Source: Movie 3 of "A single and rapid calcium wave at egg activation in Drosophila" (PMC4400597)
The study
The authors dissect mature (stage 14) Drosophila oocytes, activate them outside the female with a hypotonic activation buffer, and image intracellular calcium to ask whether and how it changes at egg activation.

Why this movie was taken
It follows calcium in one mature oocyte after activation buffer is added. The oocyte expresses UAS-myrGCaMP5, a calcium sensor targeted to the inner side of the plasma membrane (brighter when calcium rises). If this is Movie 4, the buffer also contained cytochalasin-D, which disrupts actin. Single greyscale fluorescence panel, confocal, 20x objective. Each frame should be a maximum projection of a z stack (about 38 µm, one stack per 20 s if Movie 3; about 41.5 µm, 30 s if Movie 4). No clock or scale bar is visible in the frames supplied. In the paper's figure of a comparable oocyte, the dorsal appendages lie to the left and are autofluorescent. Yolk is also autofluorescent.

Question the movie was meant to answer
Does calcium signal in the oocyte change after the buffer is added, and if so where, when and in what pattern?

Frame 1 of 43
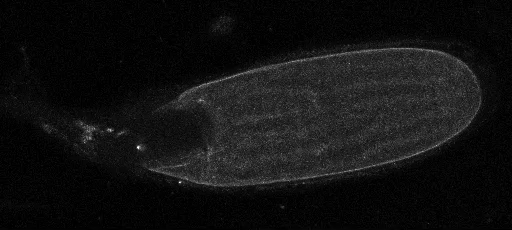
The cell is a mature stage 14 Drosophila oocyte, packed with yolk, enclosed in its eggshell and, as known from other work, arrested in metaphase of meiosis I. The autofluorescent dorsal appendages trail from its anterior end, so the smooth, rounded end opposite is the posterior pole.

In flies, activation needs no sperm. Passage through the oviduct normally swells and squeezes the oocyte, and hypotonic buffer imitates this by driving water in. Membrane stretch is thought to open mechanosensitive channels, admitting calcium that IP3 receptor release from internal stores can then propagate. The rise helps restart meiosis and reorganise maternal mRNAs and proteins. The experiment asks whether, where and when calcium rises.

For now the oocyte appears to be at resting calcium. Membrane-anchored GCaMP5 outlines the cortex as a thin, fairly even, weak rim, with no bright patch at either pole. The dim, grainy interior probably combines yolk autofluorescence with sensor on membrane captured face-on in the projection. Its faint lengthwise streaks may be shallow folds in a still-dehydrated oocyte, and the dark anterior pocket may be a hollow in its surface beneath the shell. Bright specks among the appendages are probably autofluorescence, not calcium signal. This gives the baseline for judging any rise.

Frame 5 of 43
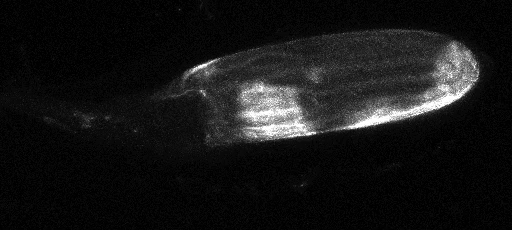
The oocyte has begun its activation calcium rise, and calcium climbs in separate cortical domains while much of the surface stays at rest. The cortex is still quiet at frame 2. At frame 3 the oocyte jerks, probably as buffer arrives, and myrGCaMP5 brightens sharply in one patch on the flank near the posterior pole. High calcium then occupies the pole and spreads anteriorly along that flank. From frame 4 an anterior shoulder also lights up, and a small spot on the anterior flank grows into a broad block by frame 5.

Mechanical opening of channels, Trpm in other work (PMC7252351), probably admits calcium first where the membrane is strained most, and local release from stores may then carry each rise outward. Stripes within the block follow the lengthwise folds.

Between frames 2 and 4 the visible width of the oocyte also drops by about a quarter, while debris marking the old outline stays put. Swelling buffer should not shrink the cell, so the oocyte has probably lifted or rolled, taking one flank out of the imaged depth. Several domains suggest several starting sites, but they could connect on that hidden cortex, and the movement may have exposed activated membrane.

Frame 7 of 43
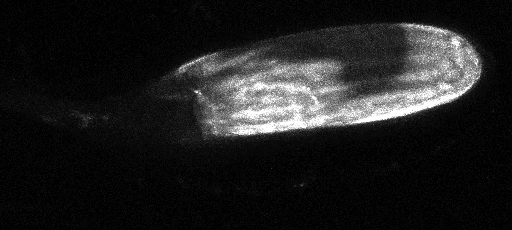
The oocyte's calcium domains are growing into one another, so the local rises are becoming one near-continuous wave across the imaged cortex. By frame 6 the anterior block has taken in the small mid-flank spot that lit up ahead of it in frame 5, and it meets the posterior domain along the flank. By frame 7 it reaches the anterior margin, while the posterior domain has advanced anteriorly. One dark stretch of mid-to-posterior cortex remains at rest between them.

The front stays sharp and the membrane behind it stays bright, which suggests regenerative release rather than simple diffusion: calcium probably sensitises neighbouring IP3 receptors, with influx helping. If the oocyte is about 500 µm long, the posterior front moves at roughly 1-2 µm/s, depending on the place along it. Control oocytes activated in buffer in another study averaged 1.6-1.9 µm/s (PMC7252351), so this front travels at an ordinary speed even though it shares the cell with an anterior rise. No part has visibly begun to recover.

The bright arc inside the block follows a faint line already present in frame 5, so it is probably a membrane fold rather than a second front.

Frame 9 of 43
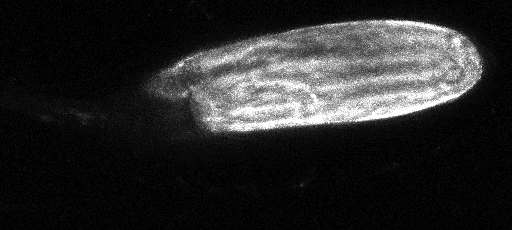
The oocyte's separate calcium rises have now merged into a whole-cell response, with elevated calcium across essentially all the cortex in view. At frame 8 the posterior front has swept anteriorly into the resting patch, while the tip of the anterior block barely advances. The anterior flank above the block and the narrow tip beside the pocket also light up at frame 8. By frame 9 the resting patch is gone.

If the oocyte is about 500 µm long, the posterior front covers roughly 35-40 µm between frames 7 and 8, close to 2 µm/s. The last gap is wider than that front alone would cross in one interval, so it probably closes because fronts converge from several sides, including possibly from cortex out of view.

The fronts leave no visible boundary where they meet, as expected if the membrane behind each is already activated and cannot fire again at once. Long stripes cross the newly activated cortex too, supporting folds rather than separate waves. Early-activated regions remain bright, so clearance has not visibly begun.

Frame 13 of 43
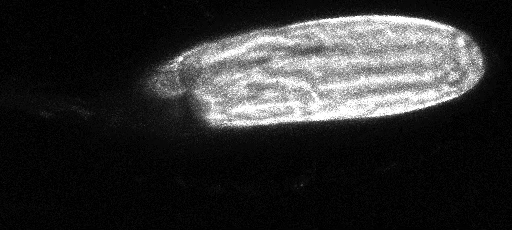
The oocyte's calcium is still building after its fronts have met: no new front appears, but myrGCaMP5 keeps rising over most of the cortex. The middle of the flank, the last cortex to activate, gains most, so frame 9 marked the front's arrival there, not its peak. The anterior shoulder also climbs steadily. The posterior cap, which activated first, levels off by about frame 11.

GCaMP5 responds within seconds, so this climb over 80 seconds probably reflects continued influx or store release that still exceeds removal by pumps, except at the posterior cap, where the two already look balanced. Near-saturated signal at the rim could hide small changes there, but no early-activated region clearly dims.

The long stripes and bright arc keep their positions while calcium evens out around them, further supporting folds. The cell in view widens by only about 2-3%, so any swelling in this interval is small and has not smoothed the surface; slight settling into the imaged depth would look the same.

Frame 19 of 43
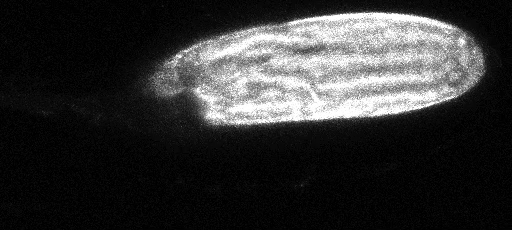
The oocyte reaches its calcium maximum, and the posterior cap is already starting to recover. No new front or repeat rise crosses the cortex. Over the 2 minutes since frame 13, myrGCaMP5 creeps up along the anterior flank and mid-flank and is flat by about frame 18, so influx and store release are probably just offsetting the pumps there. The rise far outlasts a brief spike.

The posterior cap behaves differently: its signal slips steadily by about a tenth, frame after frame, while the rest of the cell holds or rises. The cap activated first, so its release may be ending first or its pumps may be ahead. A tilt of the oocyte is an unlikely cause, because the cell barely moves and the pole keeps its position.

The long stripes and bright arc persist in the same pattern, as expected of folds in the membrane. The cell in view widens by another 2-3%, so continuing water uptake is possible, but it has not visibly rounded the oocyte or smoothed its surface.

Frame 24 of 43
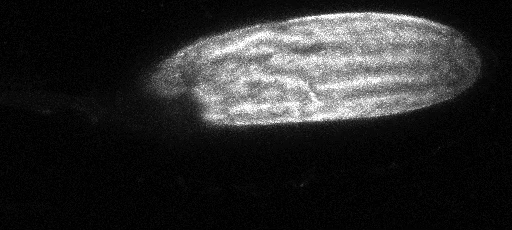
The oocyte has begun to recover, and recovery leads from the posterior pole. myrGCaMP5 at the posterior cap falls to half by about frame 22 and has lost roughly four fifths of its rise by frame 24. The posterior flank follows and has lost about half, while the middle and anterior cortex have lost only about 10-20%. So the early dimming at the cap has become a wave of recovery moving forward through the posterior part of the cell.

Unlike the rise, this fall has a graded edge, not a sharp one. Pumps returning calcium to stores and out of the cell are probably outpacing influx and release first where release began first. The posterior cap stayed above half its peak for about 6 minutes, so each region may simply hold calcium for a set time. The anterior block, which activated only about 40 seconds after the cap, lags it more than that in recovery, so activation order does not explain everything.

The pole tip shifts back slightly at frame 22, which may exaggerate the loss at the very edge, but not the loss well inside the posterior flank. The folds persist.

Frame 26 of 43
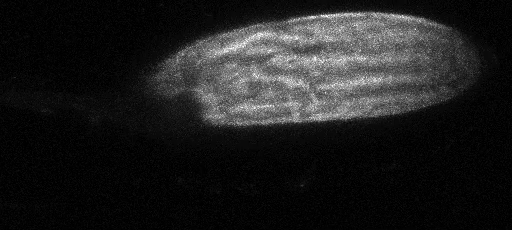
The oocyte's recovery now involves the whole imaged cortex, with the posterior end far ahead. The posterior cap has nearly finished losing its extra calcium by frame 26, and the posterior flank keeps only about a fifth to two fifths of its rise. Over the same 40 seconds the middle and anterior cortex drop to roughly half. The edge of recovery has therefore advanced forward by about a quarter of the cell, and beyond it the middle and anterior cortex fall almost together. The anterior end runs slightly ahead of the middle, perhaps by 10-20 seconds, which would fit a second, weaker start from that pole.

Store and plasma-membrane pumps could clear calcium this way if channels close, or IP3 falls, first at the posterior end, but the movie cannot tell which.

Bleaching alone fits poorly, because it should have dimmed the long plateau too and should not start at one pole. A focus shift is also unlikely to be the main cause, since the outline and folds stay in place.

The folds remain brighter than their surroundings as both dim, as expected where extra membrane carries more sensor. Away from the posterior cap, calcium still appears above rest.

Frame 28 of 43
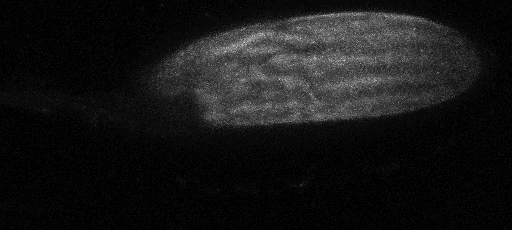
The oocyte keeps clearing calcium, and its regions become more alike as they approach rest. The posterior cap has essentially reached its floor, and the posterior flank is close behind. The mid-flank and anterior domain still hold about a quarter to a third of their rise, and they lose most at both steps, so the posterior-to-anterior difference shrinks. Recovery in these remaining regions no longer moves as an edge. They fade together, which fits pumps working in parallel along the membrane while influx and store release wane.

The autofluorescent dorsal appendages do not dim with the oocyte and, if anything, show slightly better. That argues against a general loss of illumination, although a small settling of the appendages into the imaged depth could add to their signal.

The lengthwise folds and the arc keep their places but stand out less. They probably fade because the sensor on them is losing calcium, not because the surface is smoothing, since the outline is unchanged.

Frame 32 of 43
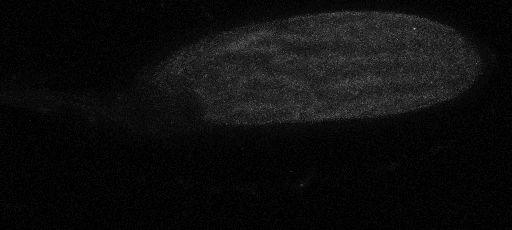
The oocyte has cleared its calcium rise and is back near rest, a little under 10 minutes after the first cortex activated. The posterior cap is already flat through this interval. The anterior domain and mid-flank lose what remained, with no renewed rise, so the earlier gradient has disappeared. The posterior half now looks as bright as, or marginally brighter than, the anterior half, as it did before activation. Pumps are probably finishing removal in parallel, while influx and store release have largely stopped.

The arc and lengthwise folds are now barely distinguishable. Unchanging yolk autofluorescence probably makes up more of the remaining signal, which would mute their contrast even if the folds persist. Some smoothing by water uptake is possible: compared with the similarly dim cell at frame 5, the oocyte in view is now about a tenth wider, gained slowly. That may be real swelling, or settling that brings more of the flanks into the imaged depth. The appendages stay visible, again arguing against failing illumination.

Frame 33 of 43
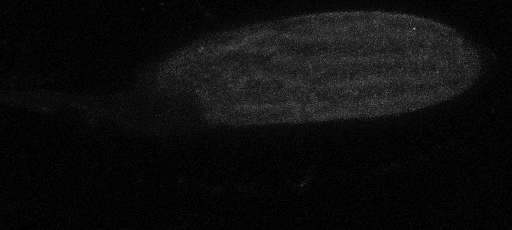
The oocyte is still near the end of its calcium recovery, and little changes in this single interval. Its cortical myrGCaMP5 signal dims slightly at most, evenly along the imaged surface, and no new domain or front appears. The fall has therefore slowed, as expected if pumps have little excess calcium left to clear and yolk autofluorescence supplies more of the remaining glow.

The lengthwise folds and the anterior arc are still in place once the dim signal is brightened, so the smoothing I allowed for at frame 32 looks unlikely: they faded mainly because the sensor on them lost calcium. The oocyte surface has apparently kept its creases through the whole rise and fall, even though the cell in view has slowly widened. The outline does not change in this interval. The cortex has so far shown one rise with no repeat, though a weak release outside the imaged depth would be missed.

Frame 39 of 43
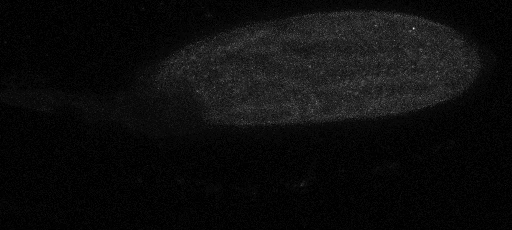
The oocyte has settled close to resting calcium and stays there. Over six intervals, about 2 minutes, cortical myrGCaMP5 drifts down only slightly, with no patch re-igniting at the posterior flank or anterior shoulder where the rise began. Pumps and any residual leak are probably now nearly balanced, and much of the remaining grainy glow may be yolk autofluorescence, which does not report calcium.

Across the 12 minutes since the first cortex activated, the imaged membrane has shown one rise and one recovery. This differs from the repeated oscillations known from fertilised mammalian eggs, and fits a single trigger whose store-release machinery has not re-fired. A weak or out-of-view release could still be missed.

The lengthwise folds and anterior arc keep their places but grow a little fainter against the grain, becoming about as faint as the streaks were before activation. Declining sensor signal explains this without smoothing, and the oocyte's outline does not visibly swell in this interval.

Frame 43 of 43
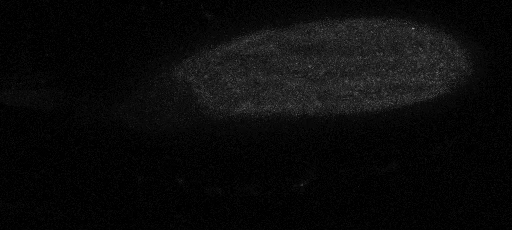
The oocyte stays near resting calcium to the end, with no renewed domain or front. Through frame 42 its weak myrGCaMP5 signal barely changes, so pumps and leak are probably close to balance.

At frame 43 the cell looks abruptly smaller: both ends and both flanks pull inward and the pointed anterior tip shortens, within one interval after a long stable outline. This is probably not shrinkage, which hypotonic buffer would not favour. The appendages partly fade at the same moment, most near the egg, while debris outside stays put, so the projection probably samples a different or incomplete depth, although a tilt of the egg is possible. The slight dimming there therefore cannot be read as further calcium loss.

Over roughly 13 minutes from the first rise, this oocyte shows one calcium transient: separate posterior and anterior starts, merging, a maximum held for minutes, then a recovery that led from the posterior end. That timing fits a response to the buffer, but this movie alone cannot show whether entry, store release or actin controls it.

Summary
The mature oocyte begins near resting calcium, arrested in meiosis (known from other work). After buffer is added, probably by water-driven membrane stretch, its cortex fires one long calcium transient. At about 20 s per frame, the first rise (frame 3) comes about 40 s into the movie, near the posterior pole, and an anterior shoulder and anterior flank follow at frame 4. Sharp fronts, at roughly 1-2 µm/s, spread until the domains merge by frame 9, 2 minutes after the first rise. Other studies find that entry through mechanically opened Trpm channels starts the wave and release through IP3 receptors carries it (PMC7252351). Sharp fronts with sustained signal behind them fit that.

Calcium keeps climbing until about frame 18, 5 minutes after the first rise. Recovery starts at the posterior cap, which already slips between frames 13 and 19 and reaches half at frame 22. It moves forward through the posterior quarter or so of the cell over about 80 s, and then the middle and anterior fall almost together, to half at about frame 26. The cell is near rest by frame 32, just under 10 minutes. No second rise follows through frame 43 (13 minutes). The movie does not show meiosis, mRNA or protein changes.

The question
Yes, calcium signal changes: the movie answers this clearly for the imaged cortex of one oocyte. Frame 1 shows rest, frames 3-9 separate posterior and anterior rises that spread and merge, frames 9-19 the climb to a maximum, and frames 20-32 a recovery led from the posterior end. Frames 33-42 stay low; the view changes at frame 43.

The pattern is only partly resolved. As calcium first rises, the visible width of the oocyte drops by a quarter, probably because it lifts or rolls, and the anterior and posterior domains could connect out of view. The buffer's causal role is inferred from timing, without a control here. The wave covers the cell, unlike the study's cytochalasin-D oocyte, in which both posterior and anterior rises stall, so this is most likely the untreated Movie 3.

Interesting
1. Calcium appears to start at both posterior and anterior sites. Strain or channels may be concentrated at several places. Confidence is moderate, because rolling or a hidden connection could mimic this. Faster imaging of the whole depth in held oocytes, with and without channel blockers or cytochalasin-D, would test it.

2. The recovery travels too, but with a graded edge, and only through the posterior part. Each measured patch of cortex stays above half its peak for about 5.5-7 minutes, whether it lit up early or late, so recovery may largely follow a local timer set by activation. The order differs between oocytes: in the study's other movies one recovers from the posterior end and another from the middle outward. I am confident of the posterior lead, less sure of the slight anterior lead over the middle. Ratiometric imaging with a membrane reference, plus pump inhibition, would test what sets the timer.

3. Lengthwise creases and an anterior arc keep their places through the rise and recovery, while the cell in view slowly widens by about a tenth. Folded membrane may absorb water uptake or hold local tension. Persistence is likely, but their identity as folds is probable only, and the widening could be settling into the imaged depth. A membrane dye, volume measurement and a tension probe across buffer strengths would test it.

